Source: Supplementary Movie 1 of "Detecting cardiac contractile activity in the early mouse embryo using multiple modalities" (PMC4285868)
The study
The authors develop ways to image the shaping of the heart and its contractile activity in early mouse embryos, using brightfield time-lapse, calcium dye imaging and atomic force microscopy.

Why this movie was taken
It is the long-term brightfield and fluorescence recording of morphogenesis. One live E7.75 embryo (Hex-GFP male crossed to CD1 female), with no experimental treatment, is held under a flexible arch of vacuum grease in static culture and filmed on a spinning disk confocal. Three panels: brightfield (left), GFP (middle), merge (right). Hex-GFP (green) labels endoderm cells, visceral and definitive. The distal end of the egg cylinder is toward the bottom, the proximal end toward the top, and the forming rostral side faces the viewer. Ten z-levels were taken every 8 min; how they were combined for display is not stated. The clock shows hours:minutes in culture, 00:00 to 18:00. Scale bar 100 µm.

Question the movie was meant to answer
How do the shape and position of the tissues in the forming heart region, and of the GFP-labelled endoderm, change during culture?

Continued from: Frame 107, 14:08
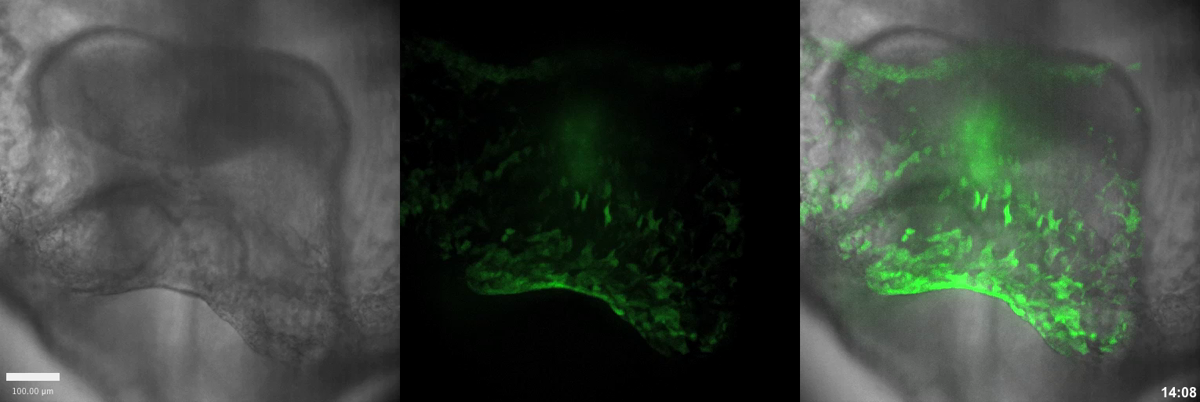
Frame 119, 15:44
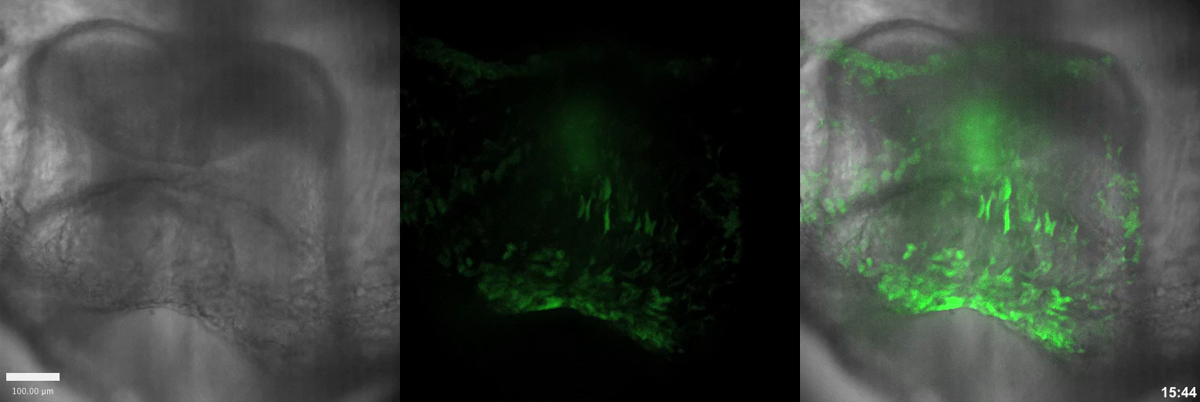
The two sides of the forming heart region are now joining across the midline. From about 14:40, the dome's outer edge and the oblique outer edge of the opposite bulge meet in one broad arch spanning both sides, distinct from the sharper lower border of the head. The inner contour of the opposite bulge does not vanish: it stays visible beneath the arch and draws roughly 25 µm toward the midline. The arch is therefore probably the wall of a shared pericardial cavity, with the cardiac crescent limbs converging inside it; that pace is within the 12 to 20 µm per hour reported for splanchnic mesoderm closing on the midline in mouse (PMC5731822). Brightfield focus may also have shifted, and I cannot resolve a closed tube or beating.

The foregut floor keeps lengthening. The Hex-GFP lip moves steadily about 40 µm distally at the midline, and the band behind it keeps pace with little change in width. The elongated cells in the gap move only about 10 µm and keep their order, so the gap widens by tissue displacement rather than by their migration. Another labelled cell brightens in line with them, probably turning into focus.

The lip's far end draws medially, while its smooth bright rim shrinks to a midline patch. Folding toward the midline fits, with rim cells rolling or stretching; lost expression cannot be excluded.

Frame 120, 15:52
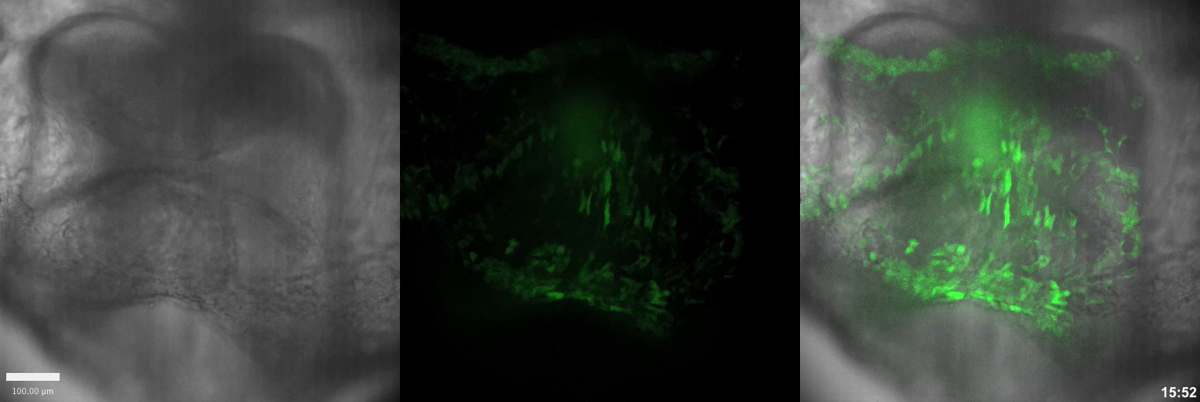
The embryo did not visibly reorganise over these 8 minutes. The elongated labelled cells, the flanking band, the lip and the head all shift about 10 to 15 µm proximally together and keep their order, so the whole embryo moved slightly and the foregut lip did not retreat.

A simultaneous focus change reveals more of the tissue. More Hex-GFP cells sharpen proximal to the elongated group, reaching the blurred roof patch, and most are stretched along the proximal-distal axis. They probably belong to one sheet of foregut endoderm, perhaps with axial midline cells, drawn out between roof and lip as the pocket lengthens, although endocardial precursors remain possible. The labelled band along the extraembryonic border, which the head now overlaps, also joins over the midline, so the earlier gap there was at least partly one of depth.

The lip's bright midline patch shrinks in this new plane, which weakens rolling or lost expression as explanations for its recent shrinkage. Brightfield still shows the cardiac arch, with one side's dome clearer; a closed tube is not resolved.

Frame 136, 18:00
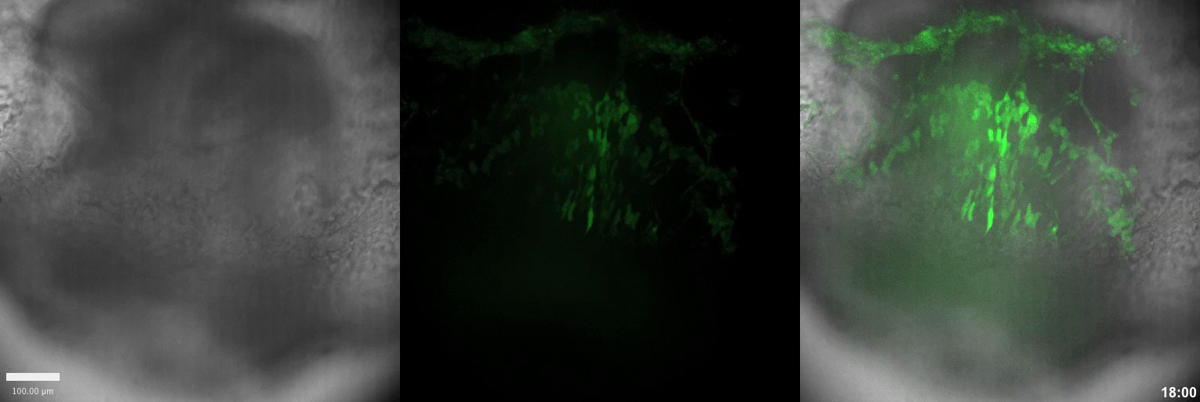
The foregut endoderm is now revealed as a long, continuous sheet, while the heart region leaves the focused depth. The Hex-GFP lip disappears first, then the band behind it, until by about 17:20 only haze remains there. Over the first half hour, as the lip goes, the blurred roof patch resolves into distinct cells. Brightfield blurs as well, so the lip and band are probably out of focus rather than lost or no longer expressing Hex, and the roof's earlier dimming was mainly depth. A shift of the focal plane, or tilt, explains both changes at once better than swelling of the cardiac bulge alone; neither lip advance nor heart tube closure can be judged at the end.

The elongated midline cells shift about 30 µm sideways together with their neighbours but only about 10 µm along the pocket, and keep their order, so the sheet moves as one. One of them becomes two bodies in line at 16:48, which persist to the end, probably a division along the stretched axis, though an overlapping neighbour coming into focus is possible.

A thin, branching labelled strand beside the head also sharpens. Its shape fits endothelial precursors better than endoderm, but GFP alone cannot settle this.

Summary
Endoderm wraps the early embryo, and as it folds inward to line the foregut it normally helps bring cardiac mesoderm to the ventral midline. At 00:00 a Hex-GFP-positive midline strip, probably axial mesendoderm with adjoining endoderm, lay on an open cup. The midline groove deepened, and by 04:56–06:16 two head folds stood on either side of it.

From about 04:00 to 07:20 strip cells slid more than 100 µm proximally while the flanks beside them moved little, and by 07:20 they were passing beneath a continuous labelled arch, the first convincing foregut entrance. The pocket then lengthened from both ends: the head rose steadily, while the lip paused from about 08:00 to 10:00 and then advanced distally. A thick band grew behind the lip, probably containing the forming heart. From 11:52–14:08 a bulge was visible on each side of the midline, and by 15:44 one broad arch spanned both, consistent with converging cardiac crescent limbs. Stretched midline cells largely kept their order, favouring tissue displacement over individual migration. By 17:20 the lip and heart region had left focus.

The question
The movie answers this partly. For the labelled endoderm the answer is fairly clear until about 15:44: a flat midline strip (00:00) slides under an arched foregut lip (07:20), which becomes the edge of a broad band (11:52), while a roof patch is carried away with the rising head. At 18:00 elongated cells probably show the pocket lining.

For the heart region the answer is weaker. Brightfield shows a band, paired bulges and a broad midline arch between head and lip. In the study's companion movie of another E7.75 embryo, tissue in this position beats, which supports the identification, but here mesoderm is unlabelled and no closed tube is resolved. Rotation, abrupt focus shifts (08:40, 11:52, 14:00, 15:52) and unstated z-display limit depth, and 8-minute sampling cannot follow beating. GFP signal falls by about two thirds over the recording and the merge is rescaled several times, so brightness does not report Hex expression.

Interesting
First, the midline rows move proximally under the lip while the flanks stay (04:00–07:20). The foregut may therefore lengthen at first by rostral extension of the axis and head, before the lip advances. I am fairly confident of the relative movement, less of its cause; depth-resolved tracking of nuclei in axial, endodermal and mesodermal cells would test it. The dim gap between the rows may simply be the deeper groove: a related Hex reporter stays elevated in the future notochord (PMC5450328), which argues against a Hex-low notochordal plate. Brachyury and Foxa2 staining would help.

Second, midline cells are drawn out proximal-distally between roof and lip (15:52–18:00), and one probably divides along that axis at 16:48. Tension as the pocket lengthens could stretch cells and orient divisions. I am fairly confident of the elongation, but not of its cause or the division. Laser cuts and nuclear-label tracking would test both.

Third, labelled flank cells become net-like (from 04:56), and a branching strand appears beside the head by 18:00. These may be endothelial or endocardial precursors, so Hex-GFP would report more than endoderm. Confidence is moderate for the strand and low for the flank; Flk1 or PECAM1 with Sox17 or Foxa2 co-staining would help.

